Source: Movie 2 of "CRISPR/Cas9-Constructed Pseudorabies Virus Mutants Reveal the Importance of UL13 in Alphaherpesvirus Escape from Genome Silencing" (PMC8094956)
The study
The authors build PRV mutants with CRISPR/Cas9 and use them in cultured rat sympathetic (superior cervical ganglion) neurons to study the viral kinase UL13, a tegument protein, in axonal infection and in silencing of the viral genome.

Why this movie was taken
Neurons grow in three-compartment chambers that separate cell bodies from axon ends. Virus was added to the axon-end compartment and axons were filmed live, from about 30 min later. The virus is PRV 180 UL13-eGFP: red, mRFP1 on the capsid protein VP26; green, eGFP fused to UL13. Epifluorescence, 60x objective; two-colour movies were taken at roughly 1 frame per second. No clock or scale bar in the frames; axons are not outlined (no phase channel).

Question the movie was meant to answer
Do labelled capsids move in axons, how, and is UL13-eGFP signal seen with them?

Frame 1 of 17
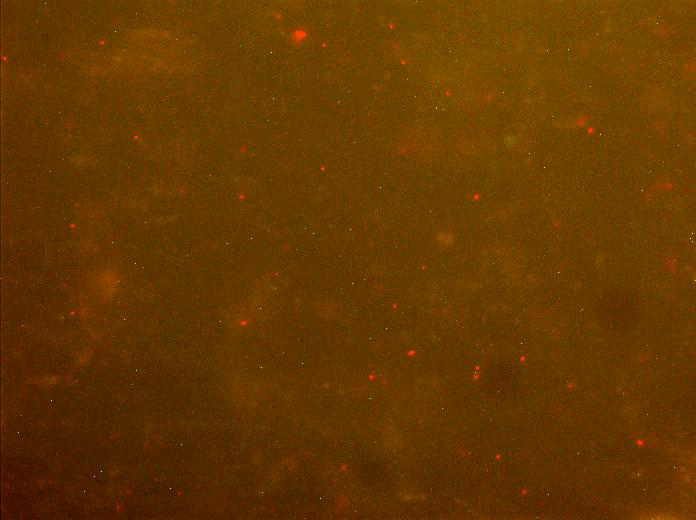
Rat sympathetic neurons have sent their axon ends into a chamber separate from their cell bodies, and pseudorabies virus has been added only to those ends. From other work, the virion envelope fuses with the axon membrane and releases the capsid. Much of the outer tegument then comes off, while inner tegument proteins such as pUL36 stay on the capsid and recruit dynein, which carries it along microtubules toward the distant nucleus at about a micrometre per second or faster, with pauses and reversals. The experiment asks whether the kinase UL13 rides with the capsid or parts from it after entry.

Some tens of VP26-mRFP1 puncta are scattered through the field, most small enough to be single particles. A few sit in close pairs, and one much larger, brighter spot is probably a virion clump. Blurred puncta lie at other depths. A still cannot separate capsids inside axons from virions stuck to the membrane or substrate, nor show which are moving.

UL13-eGFP makes no clear punctum on the sharp capsids; one faint, blurred patch lacks an obvious capsid partner. The bright background could hide a few tegument molecules, and the single-pixel specks are probably camera noise, so absence of UL13 is not established.

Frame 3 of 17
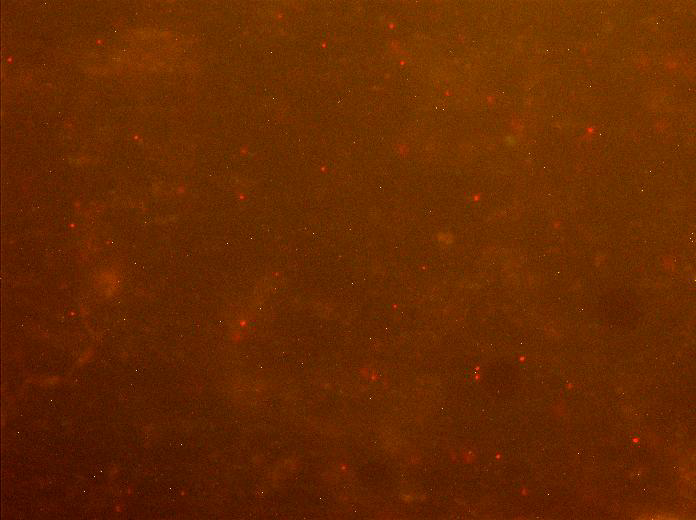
Most VP26-mRFP1 particles hold their positions, including the close pair beside the dark patch, so at this moment they are not undergoing long-range transport. They could be paused capsids, or virions stuck to the membrane or substrate. Three capsid puncta, at the two side edges and near the upper left, creep by only a few spot widths at most. That could be slow or interrupted motor transport, but also tethered drift.

Two capsids probably travel. The particle beside a sharp anchored neighbour leaves it in two long steps along a nearly straight line, blurring as it sinks out of focus. The other bright punctum has not simply vanished: a blurred particle lies partway along, then another beside a stationary punctum further on the same way, so it was probably carried off rather than lost. The big clump does vanish within one frame step while its neighbours keep their signal, which argues against bleaching; it was probably loose and floated away.

UL13-eGFP still makes no punctum on the sharp capsids or the moving ones. The lone patch stays put and keeps its brightness while the diffuse background falls by almost half, so that fall is probably bleaching of medium or cell autofluorescence rather than UL13 loss.

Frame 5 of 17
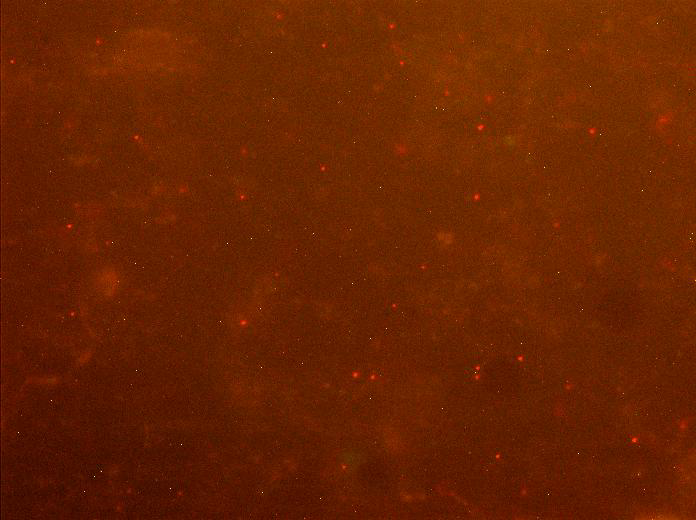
Capsids moving below the focal plane now surface, which makes VP26-mRFP1 puncta seem to appear from nowhere while most neighbours stay anchored. One sharp capsid turns up near the persistent UL13 patch. It lies ahead on the line of the particle that left its anchored neighbour in the first frames, and a very faint blur marks that line just before, so it is probably the same capsid arriving along an axon that dips out of focus. Another brightens beside a stationary punctum and edges past it. It lies on the line of the bright punctum that set off at the start, so it has probably slowed there and come up into focus.

A blurred VP26 particle enters from the right edge and moves inward by several spot widths, almost exactly along the line the first traveller took, as a second capsid on the same axon would. Drift in the medium could also carry it. A dimmer particle lower at that edge shifts less, and the left-edge capsid creeps inward, then stalls.

A faint, broad UL13-eGFP patch now appears beside a stationary capsid near the lower edge. It is offset and defocused, so it is probably a separate object at another depth. The newly sharp capsids show no distinct UL13 punctum either.

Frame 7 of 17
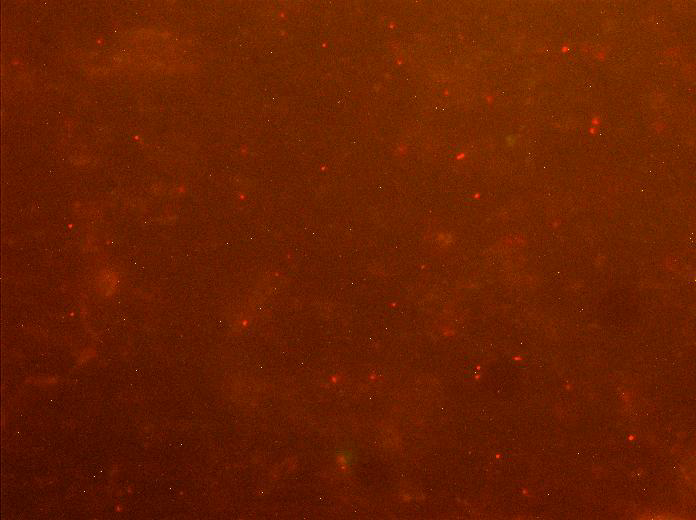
Several VP26-mRFP1 capsids now travel while neighbours stay anchored, so stage movement is not the cause. The capsid that had surfaced near the UL13 patch turns sharply off the line it arrived on, makes a long step, then a short one. The one that had slowed beside a stationary punctum also moves on, fast then slower. A bend followed by an uneven pace fits motors on a curving axon with pauses.

The blurred particle from the right edge keeps moving inward in long, slightly varying steps, sharpens, and now lies against the anchored capsid from which the first traveller set out. Two particles have therefore used one line several frames apart, which points to a shared axon. Near the top, one particle shifts the same general way, with another behind it. Flow could still carry free virions in a shared direction, but would not easily produce the sharp turn.

UL13-eGFP does not follow: its patch stays put as the nearby capsid leaves, so those are separate objects. The lower patch shifts only slightly. In the second of these frames a bright VP26 particle suddenly lies over it, beside the anchored capsid. This could be chance overlap, or a loose body carrying both labels and turning into focus.

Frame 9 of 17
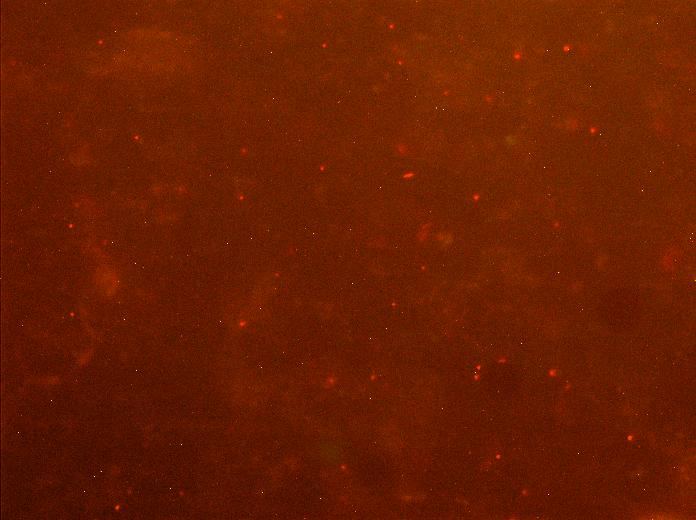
One VP26-mRFP1 capsid now behaves as a motor-driven capsid in an axon should. The particle that turned off near the upper UL13-eGFP patch runs on along a nearly straight line, with a long step and then a shorter one. It stays in focus and is smeared along its heading, most in the faster step. After its earlier short step, this fits a pause or slowdown followed by renewed microtubule transport.

The two near the top both advance, the leader in long steps and the follower in a long step then a short one. The particle that had come to lie against an anchored capsid passes it and blurs, along the line where the first traveller also blurred, so the axon itself probably sinks there. Beside the dark patch, a punctum that stayed still at first and had been creeping now steps away toward the anchored pair. It was therefore probably a paused capsid, not one stuck to the glass. On the far side of the patch another particle comes into focus, heading the same way.

The lower UL13-eGFP body shifts broadly the same way and dims. The VP26 particle that lay over it is already gone, while the anchored capsid beside it remains. No distinct UL13 punctum accompanies the running capsid.

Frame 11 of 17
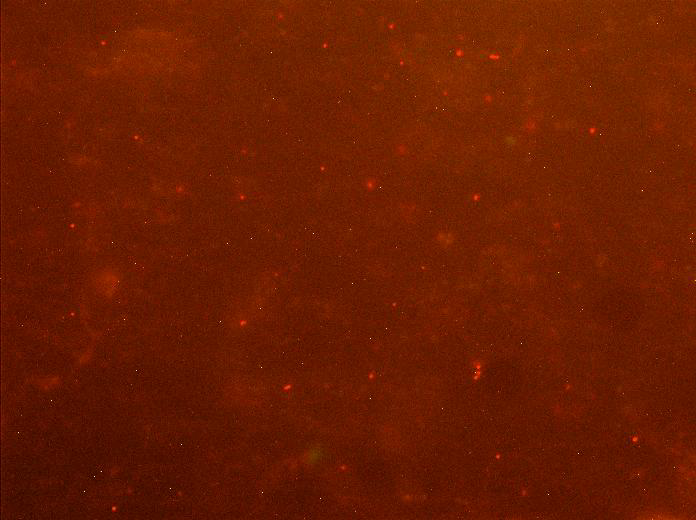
Several VP26-mRFP1 capsids now run along a common heading at independent, changing speeds, which fits motors pulling them along parallel axons better than it fits bulk flow. The two near the top both smear along their paths: the leader takes a long step, then a shorter one, while the follower speeds up and closes onto nearly the leader's line, probably the same axon. The capsid that ran earlier takes one more long step and then almost halts, slightly defocused, in a probable pause. The one that had slowed beyond the stationary punctum sets off again, blurring and then sharpening two long steps on.

Two mobile particles beside the dark patch converge on the anchored pair, leaving a tight cluster. The cluster's VP26 signal rises in two steps to roughly double the pair's own, as expected if both arrivals stop there. That could be crowding at a shared site on one axon, though overlap at different depths would look similar.

The lower UL13-eGFP body shifts irregularly, nearly fades out, then sharpens, so its earlier fading was probably defocus. It may be a free clump, a capsid-free particle or debris. The running capsids still show no distinct UL13 punctum.

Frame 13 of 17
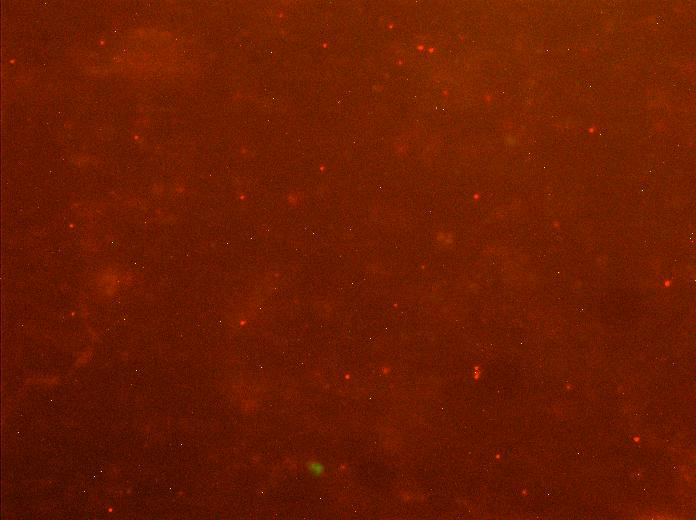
VP26-mRFP1 capsids stop and restart independently along the common heading, as motor-driven cargo in axons would. The clearest case is a punctum that had not moved since the first frame: as one particle leaves the cluster beside the dark patch, smeared along its path, this anchored punctum ahead on nearly the same line also sets off, more slowly. At least this anchored particle was therefore a paused capsid rather than a virion stuck outside. The cluster loses signal as its particle departs, so that one had stopped only briefly.

The capsid that had nearly halted takes a long step, then a shorter one, while blurring, so that halt was a pause. The two near the top merge into one streak, then separate, still advancing. They probably share an axon, though which one leads is now uncertain. A bright punctum enters from the right edge on a similar heading, probably toward the cell bodies.

The lower UL13-eGFP body brightens about fivefold into focus, shifts largely across the capsids' heading, and changes from elongated to two-lobed. This looks like a tumbling clump or debris, not axonal cargo. A VP26 punctum lies within it in the first of these frames but not the second, so it may be a loose virion clump rather than capsid-free. The moving capsids show no distinct UL13 punctum.

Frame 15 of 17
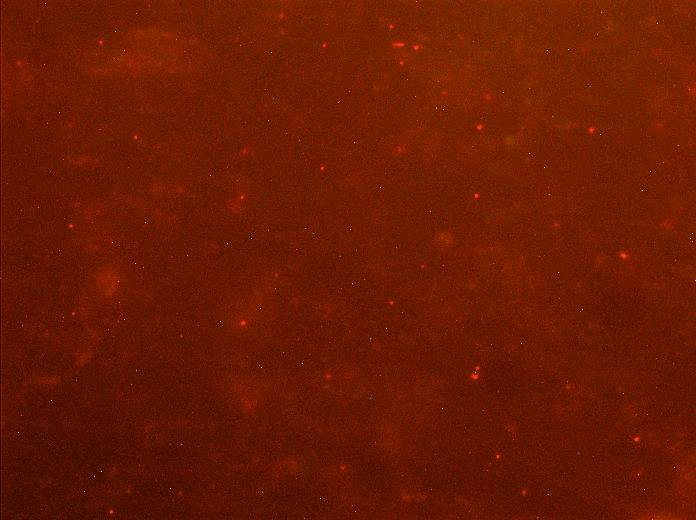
Motor-driven VP26-mRFP1 capsids keep advancing along the common heading, each at its own pace. The two near the top briefly merge, then one runs ahead, smeared along its path, while the other lags, as capsids taking turns to pause on one axon would. The capsid that entered from the right edge speeds up along a heading oblique to theirs, so its axon probably runs at an angle. Of the two travelling beyond the dark patch, the formerly anchored leader stays fairly sharp while the one behind it blurs, probably as their route changes depth. Anchored capsids still hold position, ruling out stage movement.

A sharp capsid surfaces near the upper UL13-eGFP patch, within about a spot width of where one surfaced in frame 5. The blurred particle that passed the anchored capsid was last seen just short of this point, on the same line, so this is probably that capsid. Two capsids surfacing at one spot after the same blurred approach strongly suggest one axon rising into focus, not random drift.

The lower UL13-eGFP body shifts, fades and almost vanishes while the anchored VP26 particle beside it stays put. It probably floated out of focus, supporting a loose clump. No distinct UL13 punctum accompanies the moving capsids, although weak kinase signal could be hidden.

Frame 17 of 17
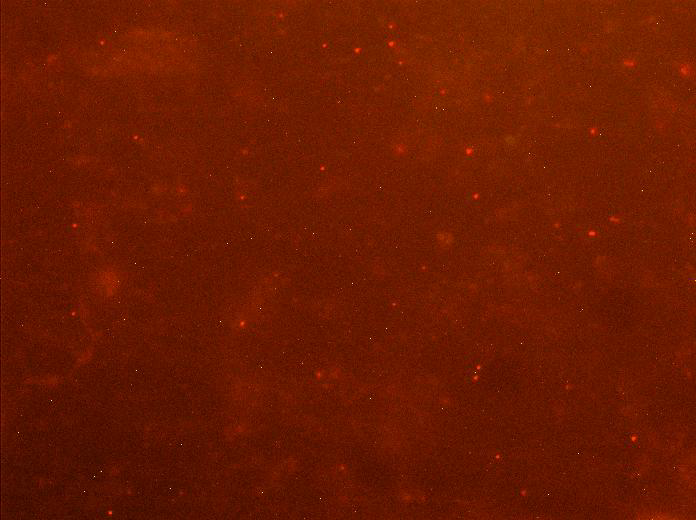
Dynein-type transport probably carries capsids one after another along the same axons here. The VP26-mRFP1 capsid that had surfaced near the upper UL13-eGFP patch turns across the common heading, smeared and then sharp again. Its first steps retrace the bend another capsid took in frames 5 and 6 before rejoining the common heading, so this is probably a curve in a shared axon rather than a crossing branch. The patch stays behind, so the two were separate.

The capsid from the right edge keeps a steady pace, and a blurred one behind sharpens as it approaches a similar line. The leader near the top takes a long step and then almost halts; the other takes a long step and stops completely. New streaks enter at the upper right, though their identities are uncertain. A particle separates from the anchored pair beside the dark patch and is then lost, leaving about the pair's original signal, so it was probably the second earlier arrival. The formerly anchored capsid beyond it pauses again.

The lower UL13-eGFP body reappears faintly, then is gone. The movie therefore supports intermittent transport of labelled capsids without distinct UL13 puncta. Early UL13 loss from capsids would explain this, but weak retained signal remains possible. Bleaching is a weaker explanation, since the upper patch keeps about two thirds of its brightness throughout.

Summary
Pseudorabies virus enters axon ends by membrane fusion. From other work, capsids moving in axons have lost envelope and outer tegument but keep pUL36 and pUL37 (PMC5749899), and ride dynein along microtubules toward the nucleus. No clock is shown. At about 1 frame per second, these 17 frames would cover roughly 16 s if consecutive, but the longest steps cross about 7% of the field. At 60x that is probably near 10 micrometres, well above the 4 micrometres per second maximum recorded for this virus (PMC8906396), so the true interval is probably longer.

About 40 VP26-mRFP1 particles stayed put for most of the movie. In frames 1–5 a large clump vanished and two others travelled, partly out of focus. One surfaced at frame 5 near the UL13-eGFP patch, turned, ran until it almost halted at 11, and restarted by 13. A second followed the same line (frames 4–14), surfaced at the same spot at 15 and took the same turn by 17. In frames 7–17, two capsids near the top advanced at changing speeds, probably on one axon. In frames 12–17, another crossed inward from the right edge at an angle. Two puncta that had been still set off: one was creeping by frame 5 and stepped away at 9, the other at 12. Neighbours stayed anchored, so neither stage movement nor uniform flow explains these runs. One UL13-eGFP patch stayed put; another body appeared at 5, tumbled brightly at 12–13, and faded, last seen at 16.

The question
The movie answers partly. Labelled capsids do move, in intermittent runs that reuse the same lines and fit motor transport in axons. The companion movie of untagged virus shows similar one-directional, stop-and-go runs. Without visible axons or a cell-body landmark, retrograde direction is assumed, and without a scale bar speed cannot be measured reliably.

No distinct UL13-eGFP punctum accompanies any moving capsid: the faint signal there is about what red-only capsids give in the untagged movie. The upper patch stands out clearly in every frame, and in the companion movie with labelled VP16 a few VP26 particles carry clear tegument signal, so bright tegument labels are detectable. This fits UL13 loss after entry but does not prove it. Anchored particles and the first-frame clump also lack clear UL13 signal, so the movie has no proof that one particle's UL13 would be detectable. Sequential colour capture could also offset fast signals.

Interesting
1. The anchored pair beside the dark patch may mark a shared stopping site. Two capsids converge there by frame 11, when its VP26 signal has about doubled; particles leave at 12 and 16, and the signal returns to its start. This could be a microtubule gap, branch or varicosity, though overlap in depth is possible. Confidence: moderate. Test: label microtubules and membrane, then map pauses over longer movies.

2. A lower-right particle creeps inward through frame 10, slides back more than halfway by 12, and is slightly inward again at 17. The left-edge particle also slips back. Opposing dynein and kinesin could do this, as could a tethered virion or swaying axon. Confidence: moderate for reversal, low for cause. Test: track them against an axon marker with and without dynein or kinesin-1 inhibition.

3. A VP26 punctum coincides with the lower UL13-eGFP body in frames 7 and 12, but not in the frames between or after. It might be a tumbling virion clump carrying both labels, perhaps with capsid-free light particles, which are known from this virus (PMC5658187), or debris crossed by chance. Confidence: low. Test: image both colours simultaneously and label an envelope glycoprotein.

